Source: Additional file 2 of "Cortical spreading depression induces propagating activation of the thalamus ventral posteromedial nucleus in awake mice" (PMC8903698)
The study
The authors image calcium in the ventral posteromedial nucleus (VPM) of the mouse thalamus through an implanted 0.5 mm GRIN lens, to see how it responds to cortical spreading depression (CSD), a wave of cortical disturbance linked to migraine aura. CSD is induced by putting 1 µl of 1 M KCl on the intact dura.

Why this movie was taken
It shows the VPM contralateral to the cortex where CSD was induced, in an awake, head-fixed VGluT2-GCaMP6s mouse on a running wheel. GCaMP6s is in VGluT2 (glutamatergic) neurons and brightens when calcium rises. Top left: raw fluorescence in greyscale with intensity bar; scale bar 0.1 mm. Top right: near-infrared camera view of the mouse. Bottom left: ΔF/F (%) over time. Bottom right: motion value, from differences between successive camera images. Both traces are drawn in full from the start. The printed clock runs from 1 s to 50 s; fluorescence was acquired at 5 Hz. The timing of KCl relative to this clock is not stated.

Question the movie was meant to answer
Does fluorescence in the VPM change when CSD is induced in the opposite hemisphere, and is any change related to the mouse's movement?

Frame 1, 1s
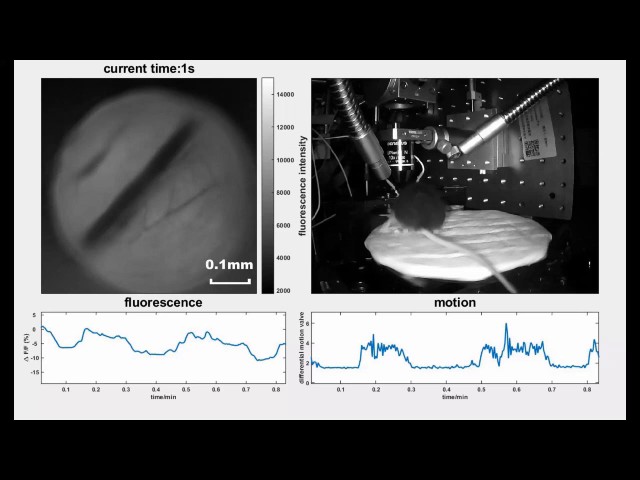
The VPM is the thalamic relay for touch and pain from the face and head. Its glutamatergic neurons receive trigeminal input that has crossed from the opposite side and drive somatosensory cortex; cortical feedback, reticular-thalamic inhibition and arousal set their gain. CSD usually stays within one hemisphere, so this VPM should be spared the wave itself. It could still be reached by crossed input from trigeminal afferents of the dura on the CSD side, or by brain-wide changes in state. GCaMP6s in the VGluT2 neurons reports their pooled calcium, and the camera tests whether running explains any change.

At 1 s the nucleus shows moderate, diffuse fluorescence with no separable cell bodies, so the signal is probably a mix of somata, dendrites and axons. The dark bands crossing it are probably blood vessels, where haemoglobin absorbs light. The mouse is already moving, because the wheel surface beneath it is motion-blurred, and the motion trace opens slightly above its resting level. ΔF/F starts near +1%. The traces, already drawn in full, show only modest swings, from about +1 to −11%, and the rises near 0.15, 0.5 and 0.8 min fall close to bouts of movement. That suggests coupling to locomotion or arousal, although blood volume or tissue shift could contribute. Whether CSD is under way cannot be judged here.

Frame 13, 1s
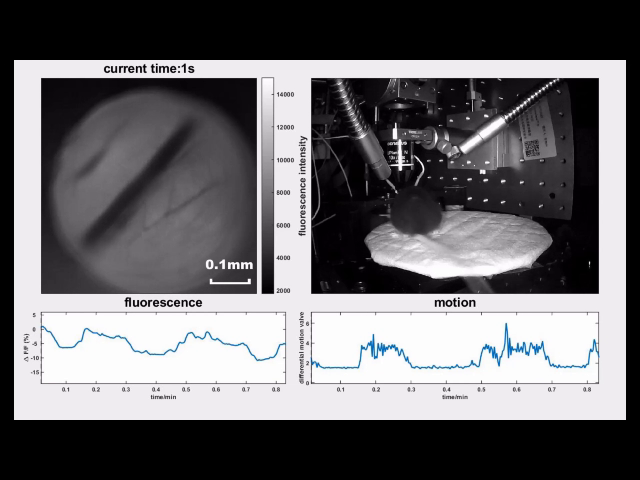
The mouse finishes a bout of stepping while the VPM population's calcium stays high and edges upward. The wheel turns beneath its hind feet at first, then its surface sharpens as it stops, and the tail begins a fast, blurred sweep back behind the body.

The nucleus brightens diffusely by about 1%, with no local bright spot and no front crossing it. A calcium level that is near its highest just after movement fits relay neurons driven by arousal and by touch from the face during the bout, with slow GCaMP6s still holding the signal up. The change is too small to prove this. The sensor decays over roughly a second or more and averages many cells, so brief or sparse firing would be missed. The large vessel moves by only 2 to 3 µm as the body shifts, but such a shift could still account for part of a 1% change.

The printed clock rounds up and the plotted traces begin only at about 1 s, so most of this movement precedes them. The motion trace opens a little above its resting level, which is the tail end of this bout.

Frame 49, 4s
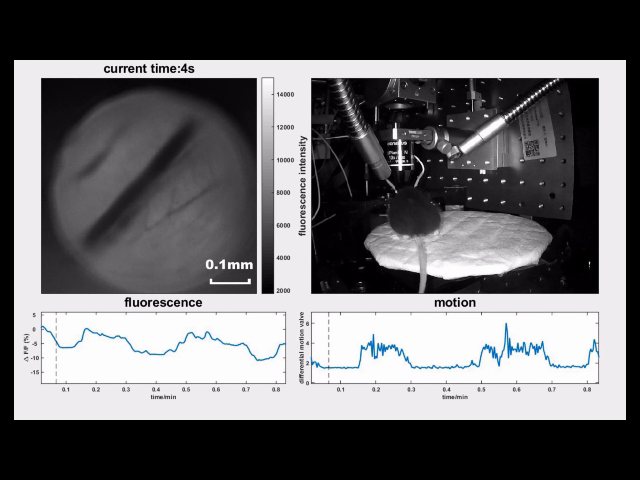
The VPM population's calcium signal falls as the mouse goes from moving to sitting still. The tail, blurred by a sweep at 1 s, hangs straight by 2 s, and from then on the trunk and wheel barely move. Motion settles from a slightly raised start to its floor near 1.6, while ΔF/F slides from about +1% to −4%.

A fall over a few seconds fits slow GCaMP6s decay as sensory feedback and arousal drive wane, probably letting relay neurons fire less. The large vessel settles into its resting position within about half a second of the stop, yet most of the dimming comes after 2.5 s, so tissue shift is a poor explanation. A change in blood flow or blood oxygen remains possible. Bleaching alone is unlikely, because the trace later recovers. The dimming is barely perceptible in the nucleus and shows no travelling front, so nothing here points to CSD. One transition only weakly supports coupling to movement.

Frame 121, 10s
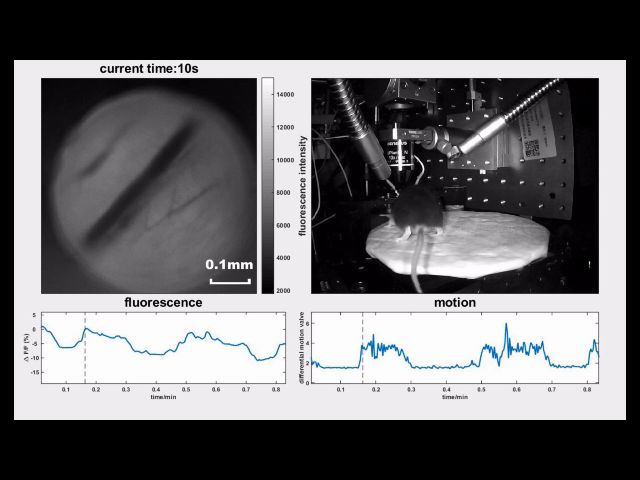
The VPM population's calcium recovers in two steps as the mouse goes from stillness to running. ΔF/F lies flat at about −6% from 5 to 7.5 s, climbs slowly to about −4% by 9 s, then jumps to zero within about half a second as the motion value steps from about 1.6 to 3.6. By 10 s the hindquarters are lifted, the hind feet are stepping and the wheel surface is motion-blurred.

The slow step begins about 1.6 s before the run, and the raw brightness of the nucleus rises with it, so smoothing of the trace does not create it. The mouse is not perfectly still then: the tail shifts slightly near 8 s, too little to move the motion value. Arousal or whisking that also produces such small movements probably starts driving the relay neurons. In other recordings VPM firing differs between whisking and quiet (PMC8660016), but the rear camera cannot show the whiskers.

All parts of the nucleus brighten together, though tissue on one side of the large vessel rises about twice as much as on the other (10 to 11% against about 6%), and no front crosses it. This second transition, in the opposite direction, strengthens the coupling to behavioural state. In cortex, calcium-independent GFP also appears to brighten by about 1% at running onset because of blood changes (PMC12119086), so part of the rise may not be calcium.

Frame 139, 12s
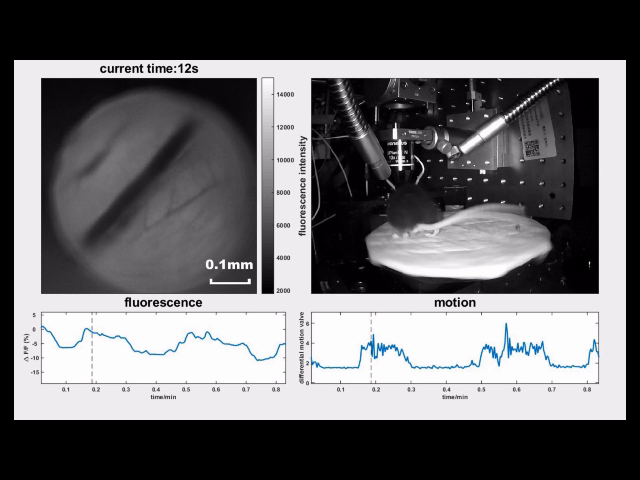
The VPM population's calcium peaks at the start of the run and then stops rising, although the mouse keeps running. Its trunk turns, the hind feet step over a motion-blurred wheel, and the tail swings from hanging behind to being held out and raised, probably for balance. Motion stays high, near 3.5 to 4, yet ΔF/F crests just above zero at about 10 s and has slipped to roughly −1% by 12 s.

The signal therefore follows the transition into running better than its continuation. A burst of arousal at onset, followed by adaptation or reticular-thalamic inhibition, could produce this shape, but the movie cannot separate these. The large vessel's shadow deepens by a few percent over the two seconds after the run starts, probably because it holds more blood, and extra blood would absorb some of the fluorescence.

The vessel itself moves by only 1 to 2 µm while the mouse runs, so tissue shift is small, but a drop of about 1% is still weak evidence for reduced firing. The nucleus shows no front or local flare that would suggest a CSD-like wave.

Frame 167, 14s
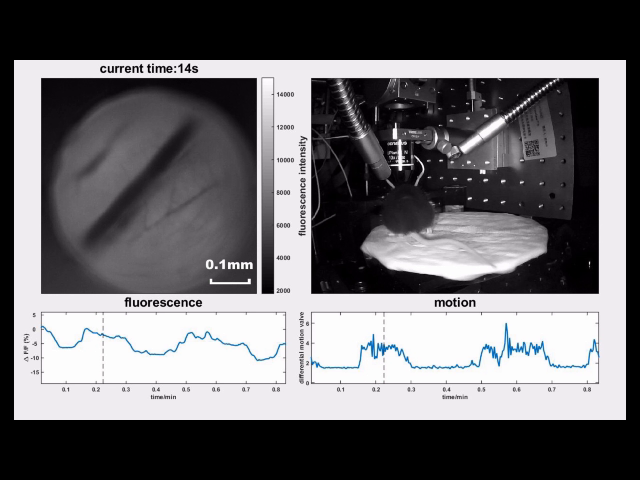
The VPM population's calcium keeps sagging slowly while the mouse continues to run, but stays well above its level at rest. The hind feet are still stepping and the wheel still turns. ΔF/F drifts from about −1% to −2%, against −6% during the earlier stillness. Arousal and sensory feedback probably sustain this raised level while the onset response adapts, although slow GCaMP6s decay or a blood-volume change could also shape the decline.

Motion spikes to nearly 5, dips below 3 and returns to about 3.5, yet ΔF/F shows no matching jump, so calcium does not follow movement moment by moment. The measure also counts tail sweeps and wheel motion, so a spike need not mean that the mouse runs harder.

The large vessel jitters by about 1 to 2 µm during the run. Such small shifts could account for part of a 1% change. The nucleus dims diffusely, if at all, without a travelling front.

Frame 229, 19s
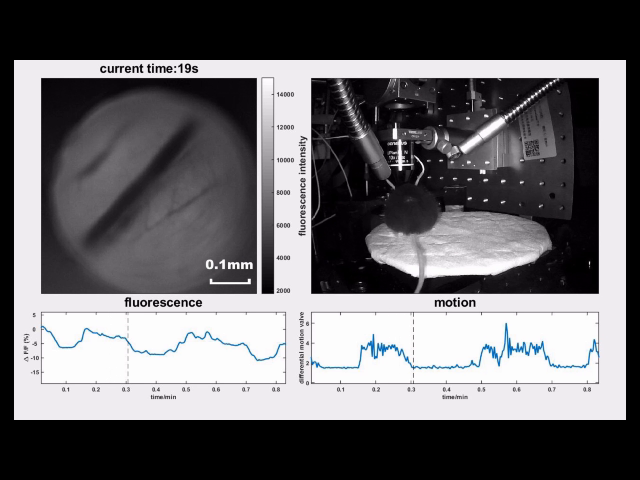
The VPM population's calcium starts to fall again as the run ends, repeating the running-to-rest drop seen at the start. The mouse slows from about 16 s. Its tail swings from held out to hanging behind, the wheel surface sharpens as it stops turning, and the hind feet come to rest under the trunk by 18 to 19 s. Motion drops from about 3.5 to its floor near 1.5.

ΔF/F holds near −3% through the first part of this slowing, then falls to about −4% by 19 s, still heading down. Calcium therefore outlasts the vigour of movement by roughly a second. Slow GCaMP6s decay probably contributes, as could arousal that lingers after the feet slow.

This second run-to-rest drop strengthens the link to behavioural state. The fine branching vessels look sharper at rest, however, so refocusing or a blood-volume change could supply part of the drop. The nucleus shows no front that would suggest a CSD-like wave.

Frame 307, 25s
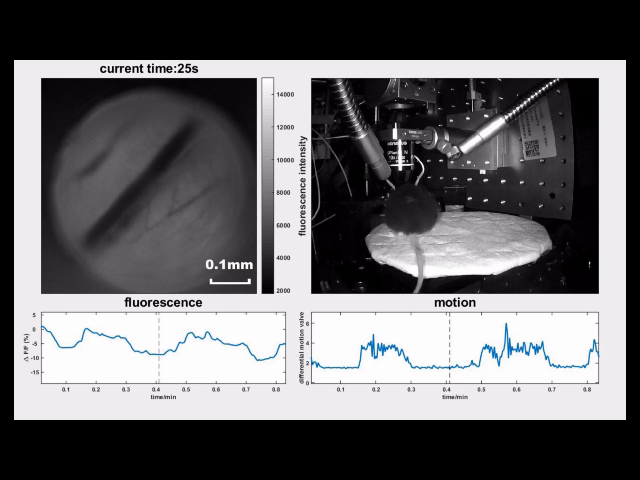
The VPM population's calcium completes its fall to a new resting low while the mouse sits still, with body and wheel unmoving, the tail only creeping, and motion at its floor near 1.6. ΔF/F drops steeply from about −4% to −7.5% by 20 s, dips to −8%, rebounds by less than a point near 21.7 s, then settles at almost −9% from 23 s. Most of the fall thus follows the end of the run, probably as GCaMP6s decays and arousal and sensory drive to the relay neurons wane. The brief rebound comes without a run, with no more than a slight drift of the tail, so it probably reflects a passing rise in arousal or facial movement.

This low lies about 2.5 points below the previous rest although motion is the same, so gross movement alone does not set the level. Deeper quiescence could contribute. So could slow bleaching: my earlier arguments excluded it as the cause of the swings, not as a background drift.

The large vessel sits 1 to 2 µm from its position in the previous rest, too small a shift to explain a fall of this size easily, although focus and blood volume remain possible contributors. The nucleus darkens diffusely, again without a CSD-like front.

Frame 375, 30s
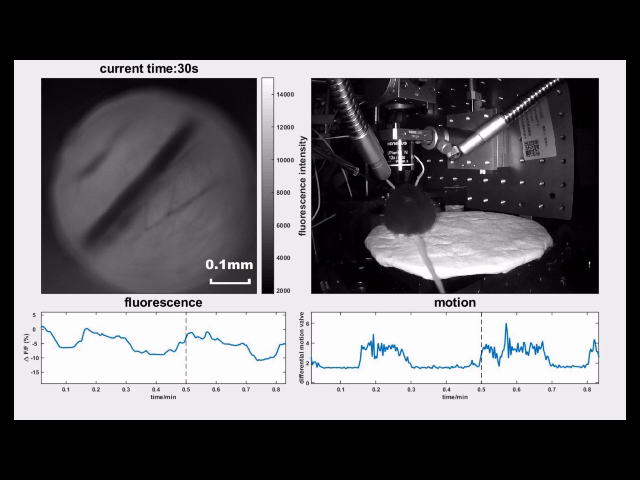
The VPM population's calcium recovers in steps, each accompanied by movement, as the mouse stirs from rest into a new run. From about 25.5 s ΔF/F climbs from nearly −9% to about −7%, just as the tail swings to a new angle and the wheel shifts slightly, movements that barely touch the motion value. It pauses there, rises to about −4.6% during a postural adjustment near 28.3 s that lifts motion to about 2, then climbs again as running starts, nearing −3% by 30 s with motion rising towards 3.5.

Calcium therefore does not clearly lead all visible movement. It rises with small stirrings well before the run, so arousal with whisking or postural activity probably drives the relay neurons across this whole transition.

A hand-held tool with a fine tip, probably the pipette or syringe that delivers the KCl, enters from about 27.5 s and its tip lies close to the head from about 29 s. It comes too late to start the first rise, but the second and third coincide with its approach. It could alert the mouse, or touch or cool the exposed dura and skull, sending trigeminal input to the VPM. The nucleus brightens diffusely, without a CSD-like front, and this rise is too early to be credited to CSD.

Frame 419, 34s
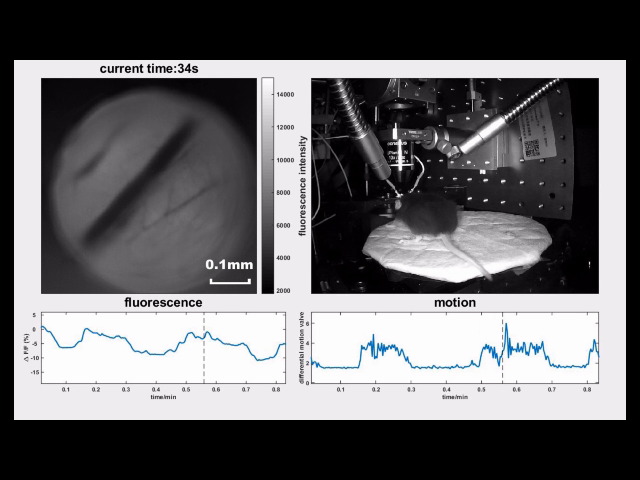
The VPM population's calcium reaches another crest at run onset, then sags as the mouse pauses and reorients. The hind feet step over a blurred wheel by 32 s. ΔF/F peaks near −1% at about 31 s, then slips to roughly −3% by 33 s. Its decline starts while motion is still near 3.5, so the pause alone cannot explain it. An onset burst followed by adaptation, as in the first run, fits better.

The fine-tipped tool stays beside the head at the start of this interval and is withdrawn by about 31 s. The mouse starts to run while it is there, so the crest may combine arousal at running onset with the disturbance of the head. If this is the KCl application, which is likely but unlabelled, any CSD would begin after it, and every earlier swing was free of CSD.

Near 33 s the wheel slows and motion dips towards 2, then the trunk swings broadside and ΔF/F turns up slightly by 34 s. The brief pause does not return calcium to its resting low, probably because arousal persists and GCaMP6s decays slowly. The large vessel jumps by about 5 µm as the mouse turns, the biggest shift so far, so tissue movement could contribute to such small changes. No CSD-like front crosses the nucleus.

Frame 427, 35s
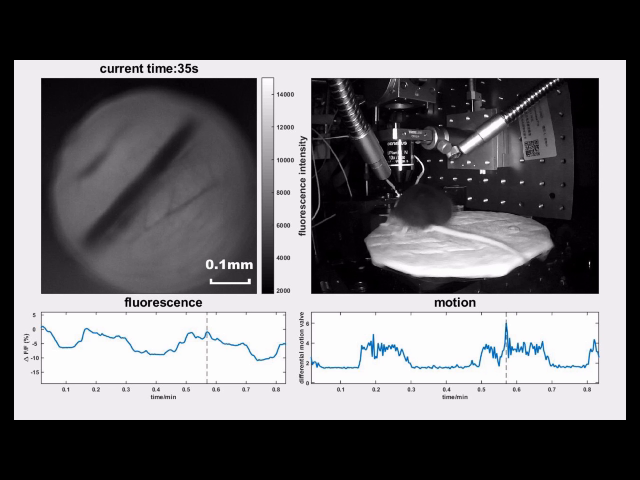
The VPM population's calcium rebounds as the mouse starts moving again after its brief pause. The trunk turns and draws up, and the tail swings outward. The wheel shifts and its surface blurs by 35 s. Motion climbs from about 3 to its highest value in the movie, near 6, while ΔF/F rises from roughly −3% to −1%, about the level of the crest at 31 s.

A second burst of arousal, with sensory feedback from the abrupt movement, probably re-engages the relay neurons. The motion spike near 5 in the first run had no matching jump. That one came in the middle of sustained running, whereas this one follows a pause, so the contrast again favours a response to onset over movement size. It remains a single 2% change, and the large vessel slides back by about 3 µm over the same moments, so tissue shift could supply part of it. The rise comes only a few seconds after the probable KCl application, but all parts of the nucleus brighten together, with no front or local flare, so it needs no CSD to explain it.

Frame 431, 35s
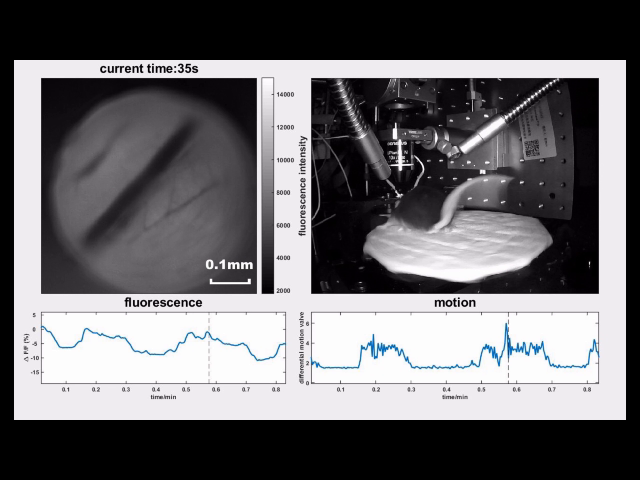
The VPM population's calcium passes its second crest and begins to ease as the mouse goes from an abrupt reorientation into renewed stepping. The tail lifts off the wheel, extends behind, then whips upward in a blurred arc, while the hind feet spread and step on the moving wheel. Motion drops from its peak near 6, and ΔF/F stands only slightly below its −1% peak.

This interval lasts a fraction of a second, too short for GCaMP6s to decay much, so the signal would stay high even if relay-neuron firing had already fallen. The start of a decline during continuing movement is compatible with another brief onset response, but does not yet establish one.

The large tail sweep probably adds much to the motion spike, so the spike is a poor measure of how vigorously the body moves. The vessels hold their positions with only slight changes in contrast, and the nucleus shows no CSD-like front.

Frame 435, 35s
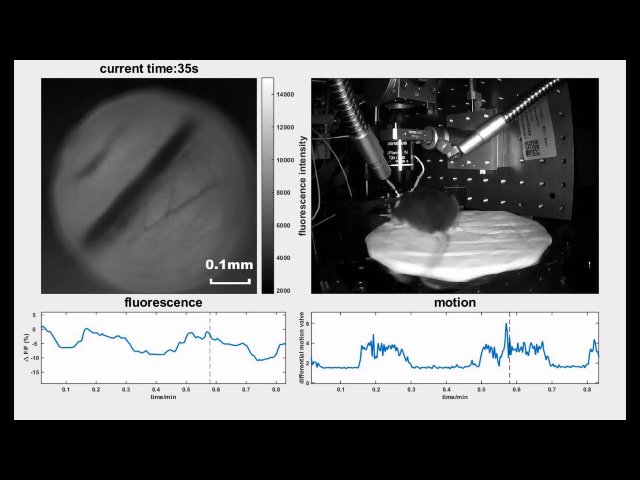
The VPM population's calcium barely changes while the mouse makes a very fast postural correction. Within a fraction of a second the tail goes from its raised arc to hanging, blurred, over the near edge of the wheel, and the trunk turns and lifts. ΔF/F eases only slightly, staying within about a percentage point of its −1% crest, and the nucleus stays evenly bright.

A swing this fast probably serves balance. It sends a brief burst of body feedback, mostly outside the VPM's own territory, since trunk and tail input reaches the neighbouring VPL. The lack of a matching step therefore fits a signal set by broader arousal or facial input, but GCaMP6s, sampled at 5 Hz and pooled over many cells, would also miss a short response.

The vessels keep their positions despite the abrupt turn, so large tissue displacement is unlikely here. No CSD-like front appears.

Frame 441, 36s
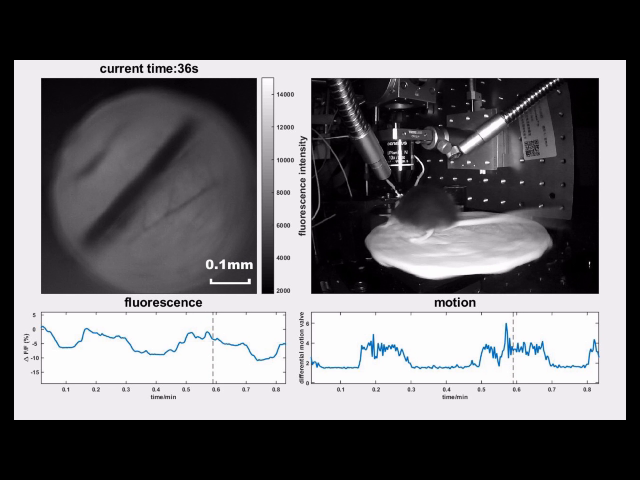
The VPM population's calcium now clearly falls from its second crest, even though the mouse settles into renewed running. Its raised tail drops to trail behind as a counterbalance, the hind feet step under the trunk, and the wheel surface blurs. Motion holds near 3 to 4, while ΔF/F slides from roughly −2% to −3%, giving back most of the 2-point rebound since the pause.

The decline I could not establish earlier is now visible during continuing movement, making this the third crest followed by a sag during running. That pattern favours a brief arousal burst at onset, with relay-neuron firing then probably adapting or being restrained by reticular-thalamic inhibition. The drop is quick for GCaMP6s, however, so absorption by blood may contribute: in other brain regions, vessels dilate about a second or two after activity rises. The vessels here hold their positions, arguing against a large tissue shift, and no CSD-like front crosses the nucleus.

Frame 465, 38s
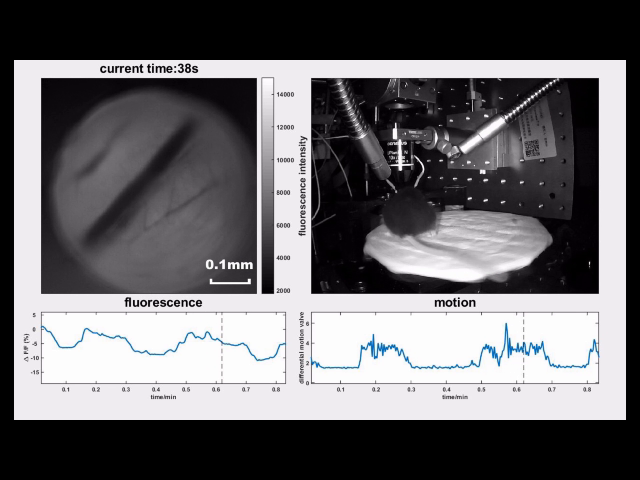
The VPM population's calcium holds briefly and then keeps sagging although the mouse runs on. Its hind feet step and spread, its trunk swings, and its tail sweeps repeatedly across the wheel, while motion stays near 3 to 4. ΔF/F stays near −3% for about a second, then slides to between −4 and −5%, without following these individual sweeps. Arousal drive that wanes after onset, together with relay-neuron adaptation, probably explains the sag, as in the earlier runs.

This level is lower than late in the first run, when ΔF/F was near −3%, but the rest before this run was also about 2.5 points lower. Measured from its own preceding rest, each run still holds calcium about 4 points up. That points to a drifting baseline, perhaps from bleaching or slowly falling tonic activity, beneath a similar running response.

The large vessel sways by only 1 to 2 µm during the stepping and keeps its contrast, so tissue shift is unlikely to produce the steady decline. No CSD-like front crosses the nucleus.

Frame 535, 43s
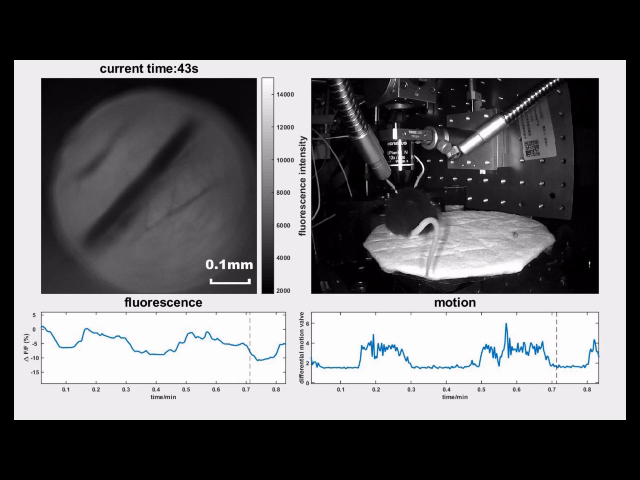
The VPM population's calcium levels off late in the run, then falls steeply once the mouse stops, the third running-to-rest drop in the movie. While the hind feet step and the wheel surface blurs, ΔF/F settles near −5%, so the sag I described reaches a plateau. That fits a partly adapted response held up by continuing arousal and sensory drive.

At about 41 s the wheel sharpens and motion falls to its floor by 42 s, while the tail sweeps aside and then curls behind the still trunk. As the run slows, ΔF/F first ticks up by about half a point, as it also did near the end of the first run, and only then falls, passing −7% by 43 s and still dropping. The lag again fits slow GCaMP6s decay and lingering arousal. The small uptick could be the brain settling or absorption by blood easing.

The large vessel returns to its resting position within about half a second of the stop and the fine branches sharpen a little, whereas the dimming goes on for longer. A shift or refocus therefore cannot explain most of the drop, though blood changes still could. The nucleus darkens diffusely, without a CSD-like front.

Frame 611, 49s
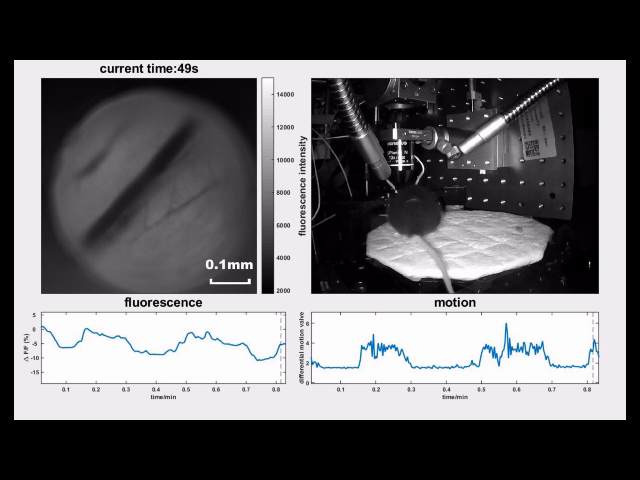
The VPM population's calcium bottoms out at rest, then rebounds as the mouse begins moving again, the third rest-to-movement rise. ΔF/F reaches its lowest value, near −11%, at about 44 to 45 s, and creeps to between −9 and −10% by 47 s. The mouse is nearly still then, but from about 45.3 s the tail and hindquarters make small adjustments that hardly register in the motion value, so the creep accompanies slight movement instead of clearly preceding it. ΔF/F then climbs steeply to between −5 and −6% by 49 s as the trunk turns from about 47.7 s, the tail swings out, the hind feet step and motion rises towards 4. Arousal with unseen whisking probably drives the relay neurons through both stages, joined by sensory feedback once the body moves.

Successive resting lows of about −6, −9 and −11% show a downward drift that movement does not explain. Bleaching is the simplest cause. The step from −6 to −9% was complete before the fine-tipped tool reached the head, so the drift does not need CSD, although a small later contribution cannot be excluded. The nucleus brightens as a whole without a front, so the clearest changes still follow behavioural state.

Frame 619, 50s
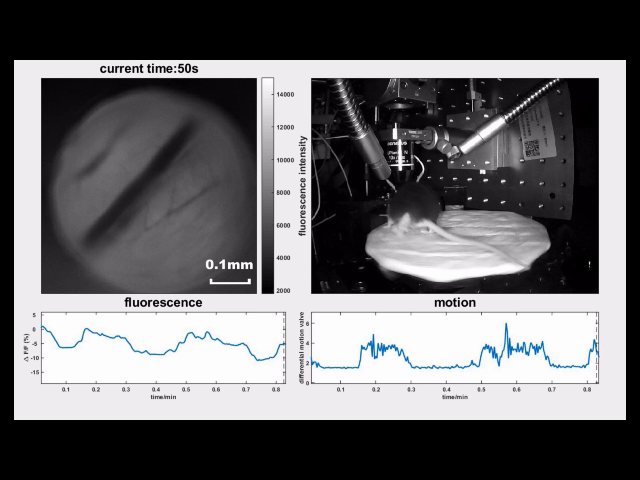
The VPM population's calcium stops climbing and holds near −5% as the mouse breaks into steady stepping. It pauses with the tail trailing over a sharp wheel surface at 49 s. By 50 s its hind feet have spread and stepped, the tail has swung out to the side and the wheel is blurred. Most of the roughly 6-point rise from rest came during the first trunk turn and step, before this steady stepping, so it again marks the transition into movement. Arousal, facial input and feedback from that first movement could all contribute. The levelling could be another onset crest, but the movie ends before any sag.

The camera picture runs about 0.2 s behind the motion trace, so sub-second leads are unreliable.

The nucleus stays diffusely bright, without a front. Overall, its swings repeatedly follow behavioural state over a downward drift, and no distinct CSD-related response is evident in the roughly 20 s after the probable KCl application. That is a short wait for CSD, so a later or subtle effect cannot be excluded.

